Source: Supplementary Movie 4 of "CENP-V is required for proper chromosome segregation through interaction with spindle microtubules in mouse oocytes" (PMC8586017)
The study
The authors ask what CENP-V, a protein first described at kinetochores of dividing somatic cells, does during meiotic maturation of mouse oocytes. They compare oocytes from normal mice with oocytes from mice lacking the Cenp-V gene, cultured and filmed after release from prophase arrest (the germinal vesicle, GV, stage).

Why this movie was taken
It is the add-back test. A Cenp-V-/- oocyte was injected at the GV stage with mRNA for CENP-V-GFP (green) and for the histone H2B-RFP, which marks chromosomes (shown in cyan). The spindle is not separately labelled. It is a single merged panel; each frame is a maximum-intensity projection of a confocal stack, one every 30 min. The printed clock is in h:min from the GV stage and runs from 04:00 to 19:00 (31 frames). Scale bar 10 µm.

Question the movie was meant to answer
When CENP-V is put back into an oocyte that lacks it, how do the chromosomes behave during maturation, does the oocyte divide and when, and where is the CENP-V-GFP signal over time?

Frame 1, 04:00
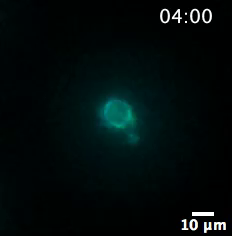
A fully grown mouse oocyte waits in prophase I with paired homologous chromosomes inside its germinal vesicle. On release, CDK1–cyclin B activity rises, the nuclear envelope breaks down, the chromosomes condense into bivalents and a spindle assembles without centrioles. The bivalents align, the checkpoint is satisfied, APC/C triggers loss of securin and cyclin B, and homologs separate, with one set leaving in a small polar body. In other studies this usually takes about 8–11 h after envelope breakdown (about 8 h in PMC6416240). Here the oocyte lacks its own CENP-V and depends on protein made from injected mRNA, so the test is whether it aligns its chromosomes and divides, and when.

At 04:00 the chromatin has not yet resolved into individual bivalents. H2B outlines a closed shell about 12 µm across, with a smaller patch beside it. This fits chromatin wrapped around the nucleolus, the "surrounded nucleolus" arrangement typical of competent oocytes, so the cell is probably still at the GV stage or only just leaving it; the envelope is unlabelled. In the paper's films of a normal and a mutant oocyte on the same clock, the chromosomes are already dispersed clumps at 04:00, so this oocyte starts later. CENP-V-GFP cannot yet be told apart: the cytoplasm shows none, and a slight excess along one side of the shell is about what H2B alone could give. In the companion film of a normal oocyte it coats the chromatin around envelope breakdown, so a little may be here too.

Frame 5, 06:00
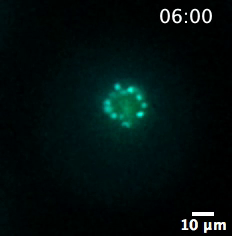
The oocyte has left prophase arrest and reached prometaphase I. H2B shows the perinucleolar shell collapsing by 04:30 into a compact, bright mass with a small outlier. This fits nucleolar disassembly and CDK1-driven condensation, so envelope breakdown probably occurred around 04:00–04:30, although the envelope is unlabelled. The mass then breaks into separate clumps by 05:00, spreads through 05:30, and by 06:00 forms a ring roughly 17–19 µm across. About a dozen bodies are resolvable; with 20 bivalents expected, some must overlap.

In other mouse oocyte studies, microtubules from many acentriolar organising centres form a ball that carries bivalents outward into a "prometaphase belt" on its surface, favouring later biorientation. This ring is probably that belt, viewed nearly end-on.

CENP-V-GFP now fills the ring's interior as a diffuse signal, seen faintly from 05:30, with no distinct kinetochore foci. That places it where the early spindle should be, suggesting spindle association, though the unlabelled microtubules leave this unproven.

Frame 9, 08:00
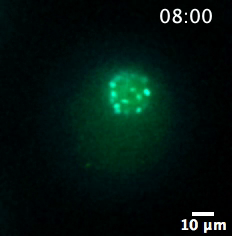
The oocyte is still in prometaphase I. Its bivalents keep changing position around a roughly 20 µm domain that neither shrinks nor elongates, and they have not gathered into a plate. From 07:00 several H2B bodies also lie inside the ring. This weakens the simple end-on belt reading: bivalents are now probably spread over a ball-shaped spindle, or some are moving inward, which projection cannot distinguish. In other mouse oocytes, bipolarity emerges only over several hours as acentriolar organising centres are sorted to opposite poles, so a lack of alignment about 4 h after probable envelope breakdown is not in itself a defect.

CENP-V-GFP brightens throughout the domain and, from about 07:00, in the cytoplasm, consistent with continuing translation building a soluble pool. It remains enriched between the bivalents without distinct kinetochore foci, strengthening the case for spindle association. By 08:00 the assembly has shifted about 5 µm off its earlier position, which could be early movement toward the cortex or whole-cell drift.

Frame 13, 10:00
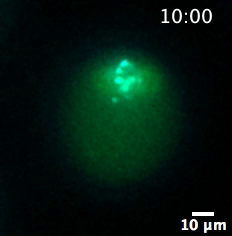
The oocyte is making its spindle bipolar and congressing its bivalents, moving from prometaphase I toward metaphase I. The bivalents still occupy a broad ring at 08:30. By 09:00 nearly 20 bodies spread through a slightly elongated domain, and by 10:00 most have gathered into an irregular band about 12 µm wide. One small body remains apart at the band's inner end, so alignment is incomplete, and homologs have not visibly separated.

CENP-V-GFP now extends past the chromosomes on both sides over roughly 30 µm, most clearly from 09:30. This is where the two half-spindles should lie and strengthens the spindle reading, though nonspecific enrichment in the surrounding cytoplasm remains possible without a microtubule label or GFP control. Kinetochore foci are still not resolved.

The chromosomes have moved another 5–6 µm toward the nearest cortex without a matching shift of the oocyte, favouring spindle migration over whole-cell drift. The inferred spindle axis still lies roughly along that cortex.

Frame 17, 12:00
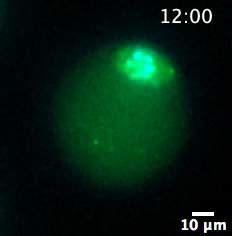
The oocyte reaches a metaphase I-like arrangement at about 10:30, when its bivalents congress into a band about 5 µm wide and one small body remains near its inner end. That order does not hold. The band is ragged by 11:00, and by 11:30 it is bent, with one body displaced toward a pole. The inferred spindle still measures about 28 µm end to end at 11:30, so it lies nearly side-on and this loss of alignment is probably real, with bivalents still correcting their attachments. At 12:00 the chromosomes form a ring-like cluster about 13 µm across, which a plate tilting toward the viewer could also give. No two separated sets are visible, so anaphase is not evident about 8 h after probable envelope breakdown.

CENP-V-GFP now outlines two half-spindle domains flanking the chromosomes, further supporting spindle association, with no resolved kinetochore foci. A bright spot at one inferred pole and small foci in the distant cytoplasm are probably acentriolar organising centres, because the companion film of a normal oocyte with labelled tubulin shows CENP-V-GFP foci at both spindle poles and in the cytoplasm; aggregates remain possible.

By 12:00 the spindle has turned and shifted several micrometres along the cortex while the cytoplasmic foci stay nearly in place, so the spindle itself probably moved, still roughly parallel to the surface.

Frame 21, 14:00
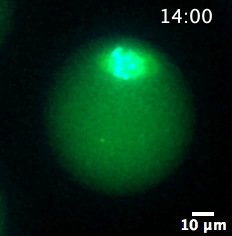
The oocyte remains in meiosis I, and its chromosomes disperse before forming a plate again. The cluster broadens to about 15 µm by 12:30, with one body outside it, and at 13:30 many bodies span the central spindle. By 14:00 most lie in a band about 5 µm wide, with at least one body displaced into a half-spindle. Tilt explains part of this: the CENP-V-GFP foci at the two spindle ends lie about 25 µm apart at 12:30 but only about 21 µm at 13:30, and the domain is longer again by 14:00. Bivalents may also still be correcting attachments. No two matched sets or polar body are visible about 10 h after probable envelope breakdown, near the end of the usual 8–11 h window.

CENP-V-GFP still extends beyond the chromosomes into both inferred half-spindles, without distinct kinetochore foci, while its cytoplasmic pool brightens, consistent with continued translation. The bright polar spot blurs at 13:00 but stands out again at 13:30, with a weaker one at the opposite end, so the inferred poles keep their CENP-V.

From 13:00 to 14:00 the spindle and the persistent cytoplasmic focus turn together around the cell centre by roughly 15–20°, so the oocyte probably rotated; this shift is not good evidence of further spindle migration.

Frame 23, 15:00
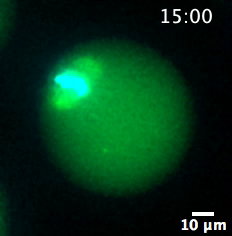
The oocyte remains in meiosis I but packs its chromosomes into a tighter plate. Several bodies are still scattered in one half-spindle at 14:00 and partly gathered by 14:30. At 15:00 H2B forms one dense, slightly curved band about 15 µm long and 6–7 µm wide, with no clear outliers. Bivalents have probably congressed, although a more edge-on spindle would also look tighter and brighter. No second chromosome set or polar body is visible about 11 h after probable envelope breakdown, so anaphase has not shown itself.

CENP-V-GFP stands out more clearly as two half-spindle domains flanking the plate, together about 30 µm long, still without resolved kinetochore foci.

After 14:30 the spindle swings roughly 40° around the cell centre, staying nearly parallel to the cortex, while the cytoplasmic focus turns the same way by only about 20°. Whole-oocyte rotation probably contributes, perhaps with tilt, but spindle sliding along the cortex cannot be excluded.

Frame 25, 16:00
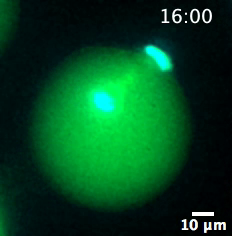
The oocyte passes through anaphase I and begins extruding one chromosome set. Between 15:00 and 15:30, roughly 11 h after probable envelope breakdown, the plate splits into two H2B masses about 19 µm apart; by 16:00 they are about 31 µm apart, with no lagging chromosomes resolved. This fits APC/C-driven securin and cyclin B loss letting separase part the homologs, so the compact plate at 15:00 was probably the final metaphase I alignment.

By 16:00 the outer set, a dense curved plate, sits at or just beyond the cell surface, with the other set deep inside. The axis now points outward, through spindle reorientation, whole-cell rotation or both. A polar body is probably forming, but its membrane is not visible and abscission is unproven.

CENP-V-GFP surrounds both sets at 15:30, then forms a tapering band between them at 16:00. This is where central-spindle microtubules should lie, suggesting relocation to the midzone.

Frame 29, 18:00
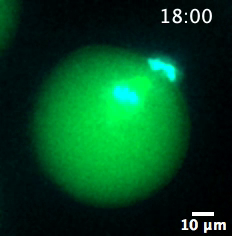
The oocyte goes straight from anaphase I into meiosis II. Its retained H2B-labelled chromosomes stay condensed, spread into separate clumps at 17:00, then gather by 17:30 into a ragged band about 13 µm long; by 18:00 this resembles a metaphase II plate. In other mouse oocytes, CDK1 activity rises again without a full interphase, sister chromatids stay paired and a second spindle assembles, with congression complete about 2.5 h after anaphase I (PMC6680117), so the pace here is ordinary. One small H2B-positive body lies about 12 µm from the band at 17:30, near the inner end of the spindle domain, with fainter H2B between them, and is barely visible at 18:00. It could be a late-congressing chromosome or a fragment.

The outer chromosome set remains at the oocyte surface and becomes irregular, favouring completed polar body extrusion, though membrane closure is still unseen. The gap between the sets narrows from just over 30 µm to about 16 µm at 17:30 as the retained set moves toward the cortex, then widens to about 21 µm at 18:00 as it moves back inward.

CENP-V-GFP loses its broad midzone band by 16:30. A tapering trail with a small spot beneath the polar body at 17:00 may be central-spindle or midbody remnant. By 17:30 the protein fills a spindle-shaped domain about 22 µm long, pointing toward the polar body and still lacking resolved kinetochore foci, suggesting association with the meiosis II spindle.

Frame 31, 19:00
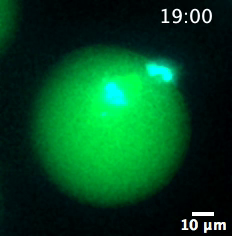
The oocyte holds its chromosomes in a metaphase II-like state, without a second anaphase or a return to interphase. In other mouse oocytes, Emi2 restrains APC/C here, keeping cyclin B–CDK1 high until fertilization (PMC1794241), but one hour of stability cannot prove arrest. H2B remains a condensed, irregular mass about 12–14 µm long that turns slightly. A small H2B-positive body like that seen near the inner spindle end at 17:30 is faint at 18:30 and clear at 19:00, about 10–12 µm from the mass. It may be an unaligned chromosome or an H2B-containing aggregate, so alignment is not certainly complete.

CENP-V-GFP still fills the spindle-shaped domain, without resolved kinetochore foci. The spindle no longer approaches the outer set; the gap widens slightly, from about 21 to 23 µm. Polar body closure remains unproven.

This oocyte, supplied with CENP-V, thus completes anaphase I about 11 h after probable envelope breakdown. In the paper's sibling films, a control separates its chromosomes by 10:30, whereas a Cenp-V-/- oocyte without add-back has not divided when its film ends at 15:30, although it started earlier. That contrast fits rescue, but these are single oocytes, and a late division of the mutant was not filmed.

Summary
A mouse oocyte leaves prophase I by activating CDK1, assembles a spindle without centrioles and, once APC/C frees separase, sends one set of homologs into a polar body. In this Cenp-V-/- oocyte supplied with CENP-V-GFP, H2B shows chromatin around the probable nucleolus at 04:00, then a condensed mass at 04:30, so envelope breakdown probably fell between them. Bivalents spread over a ring or ball about 20 µm across from 06:00 to 08:30, gathered into a band by 10:30, lost that order, and packed into a tight plate at 15:00. Anaphase I was under way by 15:30, and by 16:00 one set lay at the oocyte surface, just over 30 µm from the other. The retained chromosomes regrouped in a metaphase II-like band by 17:30–18:00, where most remained to 19:00. CENP-V-GFP rose in the cytoplasm and concentrated where each successive spindle should lie, with a brief midzone-like band at 16:00.

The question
The movie answers this partly. With CENP-V added back, chromosomes condense, eventually align (10:30, then 15:00) and separate without resolved laggards between 15:00 and 15:30, about 11 h after probable envelope breakdown. One set reaches the surface by 16:00, indicating polar body extrusion, though membrane closure is unseen. CENP-V-GFP is not distinguishable at 04:00; it lies among the bivalents from 05:30–06:00, in inferred half-spindles from about 09:30 to 15:00, between separating sets at 16:00, and over the probable meiosis II spindle from 17:30. Tubulin is not labelled here, but in the companion film of a normal oocyte CENP-V-GFP covers the labelled spindle, with foci at its poles, which supports the spindle reading. Projection and cytoplasmic signal could hide faint kinetochore CENP-V. On the same clock a sibling control separated its chromosomes by 10:30, and a Cenp-V-/- oocyte without add-back was undivided at 15:30, when its film ended. This fits rescue, slower than normal, but this oocyte also left prophase later, each film shows one cell, and there is no GFP-only control.

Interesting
First, the oocyte loses its 10:30 alignment and divides only after the 15:00 plate. At 11:30 the inferred spindle is still about 28 µm long, so the bent plate and displaced body are probably real; at 13:30 its ends lie only about 21 µm apart, so tilt exaggerates the later dispersal. Bivalents may be correcting faulty attachments under checkpoint restraint, perhaps because CENP-V is supplied late or in excess. Confidence is moderate for the misalignment and low for the cause. Three-dimensional kinetochore and microtubule tracking, with Mad2 and securin reporters and graded mRNA doses, would test it.

Second, CENP-V-GFP occupies a tapering band between the separating sets at 16:00 and loses it by 16:30, much as tubulin tapers between the sets in the sibling control. It may bind or stabilize central-spindle microtubules. Confidence is moderate for the location and low for the function. Tubulin and PRC1 co-imaging with a GFP-only control, then tests of microtubule-binding mutants, would help.

Third, a small H2B-positive body lies 10–12 µm from the metaphase II-like band at 17:30 and again at 18:30–19:00, near the inner spindle end. It could be an unaligned chromosome, a prematurely separated chromatid or an aggregate. Confidence is low. Centromere labelling with DNA staining and chromosome counts in many oocytes would distinguish these.

